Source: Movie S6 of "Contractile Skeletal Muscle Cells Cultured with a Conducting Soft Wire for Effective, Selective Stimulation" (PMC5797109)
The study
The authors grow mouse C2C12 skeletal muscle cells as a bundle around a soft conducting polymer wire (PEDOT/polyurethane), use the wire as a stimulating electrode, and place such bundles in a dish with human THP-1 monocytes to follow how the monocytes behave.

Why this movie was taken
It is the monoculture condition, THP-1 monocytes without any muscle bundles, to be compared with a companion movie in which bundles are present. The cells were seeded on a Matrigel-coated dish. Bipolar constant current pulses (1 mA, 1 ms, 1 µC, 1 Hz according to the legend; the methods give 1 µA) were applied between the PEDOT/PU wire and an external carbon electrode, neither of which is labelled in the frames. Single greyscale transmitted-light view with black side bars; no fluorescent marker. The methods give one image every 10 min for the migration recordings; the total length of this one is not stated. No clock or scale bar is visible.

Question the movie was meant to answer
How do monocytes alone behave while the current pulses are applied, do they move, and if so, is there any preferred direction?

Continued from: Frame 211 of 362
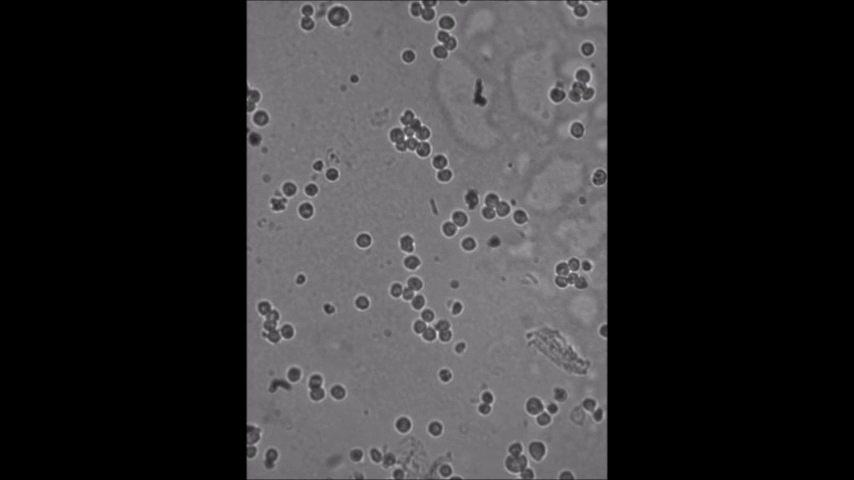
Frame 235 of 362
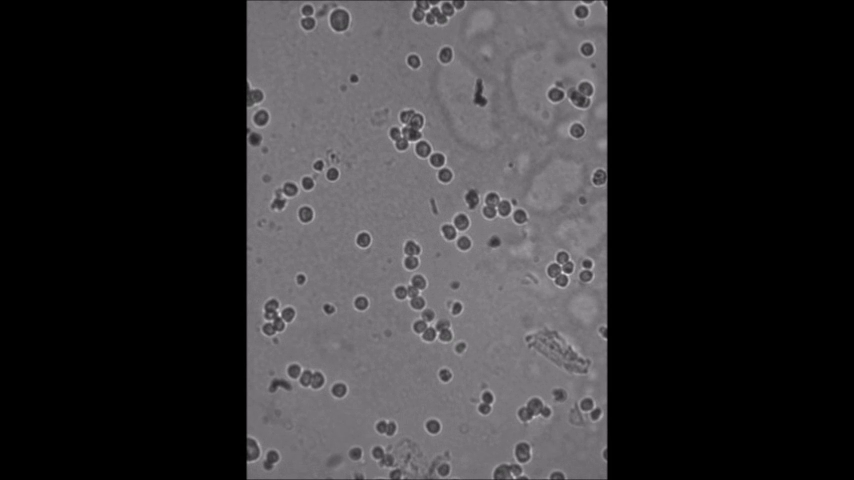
The population is still dividing. An isolated monocyte near the lower edge is replaced within one capture by two smaller touching cells, with no nearby partner to explain the pair. The presumed daughters stay together and pivot, so division again feeds the small clusters.

Elsewhere, contacts rearrange. The left five close from a chain into a ring, then loosen. Their knobbly member becomes smooth, and a small body is left outside the group, so shed or attached debris is as plausible as the blebbing I favoured at frame 211. Beside the dark fragment, a pair swings through nearly a right angle in the last two captures to meet its neighbour. Near the top, three cells leave a fourth behind and join a group at the edge, as weak cortical pushing and reversible adhesion would allow.

The ragged large lower-left cell becomes smooth, supporting reversible contraction. The pivots and regroupings share no direction, and many single cells barely move, so the pulses show no guidance.

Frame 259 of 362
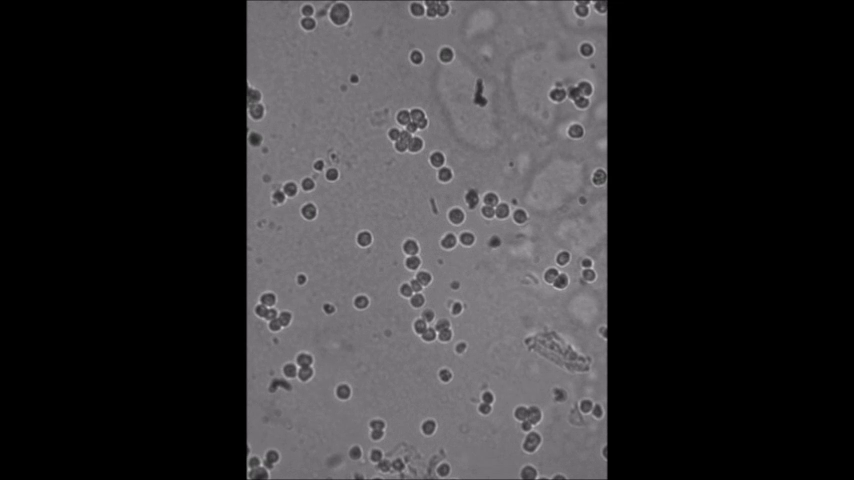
The monocytes trade partners again, and one contact is clearly won over another. The upper-central cluster takes in the top cell of the attached chain, leaving the lower two behind as a pair. It then opens into a ring and ends as two touching foursomes. The roughly eight outlines fit the earlier seven plus this recruit, so no division is needed.

Short-lived polarity appears in the pair below centre: both cells turn angular in the same capture, then round up, having barely moved. This fits cortical contraction without the adhesion or lasting front needed to crawl.

The large lower-left cell shifts stepwise along the edge, back to its small companions. A large lower-right cell moves the opposite way to join a cluster, and the presumed daughters pivot through about a right angle, so the pulses still show no guidance.

The knobbly left-hand cell, which I called apoptotic, draws into a more compact body with small bodies beside it. It stays dark and irregular, without the bright rim and smooth outline of its neighbours, so this looks like a collapsing remnant rather than recovery.

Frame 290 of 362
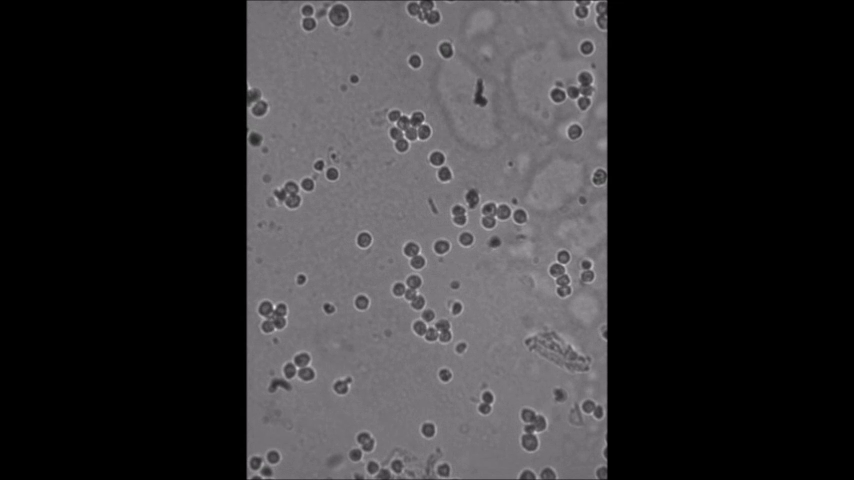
A monocyte beside the rod-like fragment divides, giving the clearest cytokinesis so far. It stays round and single for most of the interval, then becomes pinched across the middle in one capture, and ends as two smaller touching cells. The waist fits an actomyosin contractile ring closing between separated chromosomes, and no neighbour was near enough to supply the second cell. At the right, a dark member of a pair gives way to two outlines before the group opens into a chain; this restores the four cells present at frame 253, so overlap coming apart is likelier than division.

In the upper-right group, a body briefly breaks up into small round bulges over two captures, then mostly smooth outlines return. This is probably vigorous, reversible blebbing, although crowding hides which cell is which.

At the left, a lone cell moves more than a diameter over two captures and settles beside the dark, probably dead body and its neighbour. This fits brief crawling, but no engulfment is visible. The two upper-central foursomes pack into one cluster, while the central pair separates. The pair near the lower edge also pivots and shifts, at an angle to the left-side cell's path, and many single cells hold position, so the pulses still show no guidance.

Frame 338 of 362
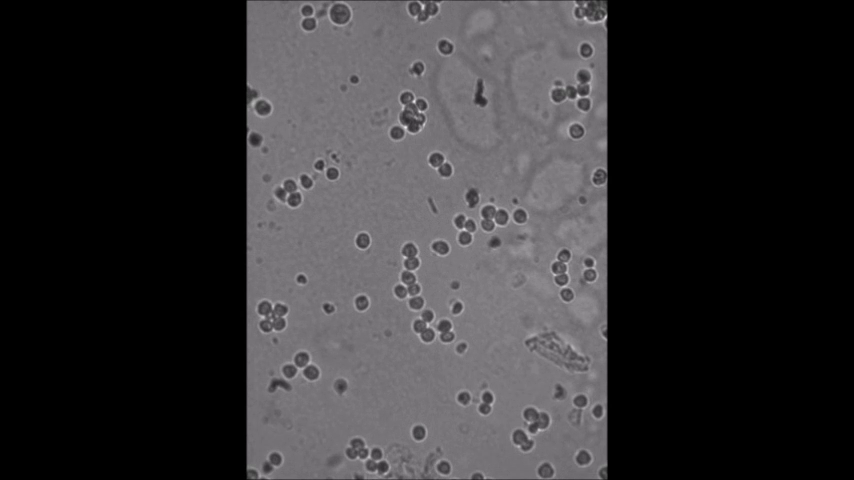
The monocytes link existing groups more than they travel. Below the centre, the pair closes onto the group beneath it partway through, and the two stay joined as a long chain to the end. The recent daughters near the rod pivot while still touching, then meet the lone cell below in the last capture. The upper-central cluster piles into overlapping outlines, but one cell is left at its margin, so contacts remain reversible.

The clearest single journey belongs to a lone cell below this chain: it holds still, crosses about two diameters over two captures, then stops near a pair. This fits a brief crawling burst, though flow is possible. Neighbours move otherwise, so guidance stays unsupported.

A large lower-right body gives way to two smaller outlines. A second outline had already shown within or beside it from frame 242 to 277, so two cells lying over one another is likelier than division. The lower-left cell with a knob loses it, then turns dull and loses its bright rim, from death or leaving the focal plane. The dark, probably apoptotic body at the left remains irregular and rimless, pressed against two smooth, round neighbours that show no sign of engulfing it.

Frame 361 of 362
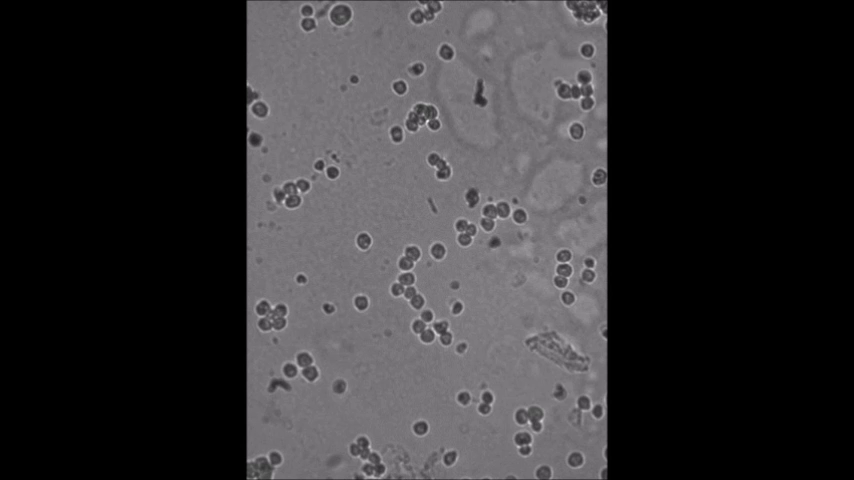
The upper member of the pair below the upper-central cluster divides. It pinches at a waist in one capture, lengthens into two lobes in the next, and ends as two small bodies, so the pair becomes three touching cells. No neighbour was near enough to supply the third, so cytokinesis is the likeliest reading.

The upper-central cluster loses its top cell, which breaks away about a diameter and then stays alone while the others remain piled together and shuffle. The lowest cell of the right-hand chain also comes away in the last capture, whereas the pair below the lower-right trio keeps its contact, so adhesion yields in some places and holds in others. A dark multicellular clump slides in at the lower-left corner, where drift is as plausible as crawling. The dull lower-left cell stays rimless and in place, with death still unproven.

To the end, these monocytes take short, intermittent steps without a lasting front. Over the whole movie the headings of the longer steps, above half a diameter, scatter without a significant common direction. An unstimulated control would be needed to test an effect of the pulses on speed.

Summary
THP-1 monocytes, which normally grow in suspension, rest on Matrigel as mostly round cells and change position in short, intermittent steps, forming and breaking weak contacts. The movie holds about 60 captures, each repeated for five to eight frames, so at 10 min per capture it spans roughly 10 h.

Early on, cells mainly shuffle and swap neighbours (frames 13-26). Divisions add cells to the groups: likely ones appear by frames 157 and 235, and pinched waists come before the new cells by frames 290 and 361. Several enlarged, dark-banded bodies (near frames 37, 157 and 253-259) are instead overlapping cells, because the earlier count returns. The longest steps, about two to three cell diameters, appear by frame 139, with another such journey by frame 338. They probably reflect brief bursts of actin-driven crawling, although local flow could contribute. Polarity is short-lived: angular, lobed or ragged cells often round up again without travelling far (frames 74-122, 235-259). By the end, groups below the centre have linked into a chain and the upper-central cluster has packed tightly, while many cells remain single. Adhesion molecules, myosin and integrins were not imaged.

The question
Monocytes alone do move, but locally and episodically, and without a detectable preferred direction. In tracks from frame 13 onward (which include some debris), the typical shift between captures is under a tenth of a diameter and only about 2% of steps exceed one diameter. Headings of the 430 steps longer than half a diameter are scattered (Rayleigh p about 0.4). Leans toward one side at frames 26, 37 and 122 did not last. The same tracking is sensitive enough to find a modest lean toward the contracting muscle bundle in the companion movie (p below 0.01), so the lack of direction here is informative, though a very weak bias cannot be excluded. The electrodes are unlabelled, so no heading can be tied to the field. Without an unstimulated control, the movie cannot show whether the pulses alter speed; in Dictyostelium, electrically neutral bipolar pulses raised speed in random directions [PMC6112078].

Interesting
1. Mobility is uneven. One isolated left-centre cell stays within a quarter of a diameter from frame 26 to 361, while others cross two diameters or more. Some cells may bind Matrigel more strongly, or be less active. I am confident of the difference, not its cause. Tracking every cell, a gentle wash and β1-integrin blockade would test it.

2. Blebbing seems to have two outcomes. A left-hand cell becomes knobbly and fragmented (frames 175-211), compacts, and stays dark and irregular to the end, probably an apoptotic remnant. Two live cells sit against it from about frame 271, roughly 2.5 h, without visible engulfment. By contrast, a body in the upper-right group bulges at frames 266-271 and outlines then smooth out. I am fairly confident of the first and unsure of the second, because cells crowd there. Annexin V, a caspase-3/7 reporter, a nuclear label and faster imaging would separate death from reversible contraction.

3. The very large cell near the upper left, about one and a half times the usual diameter, stays undivided throughout. It moves about half its own diameter between frames 19 and 26, then hardly at all. It may be polyploid, arrested, or differentiating toward a macrophage. I am confident of its persistence, but unsure of its state. DNA content, a cell-cycle reporter and CD11b or CD68 staining would help.

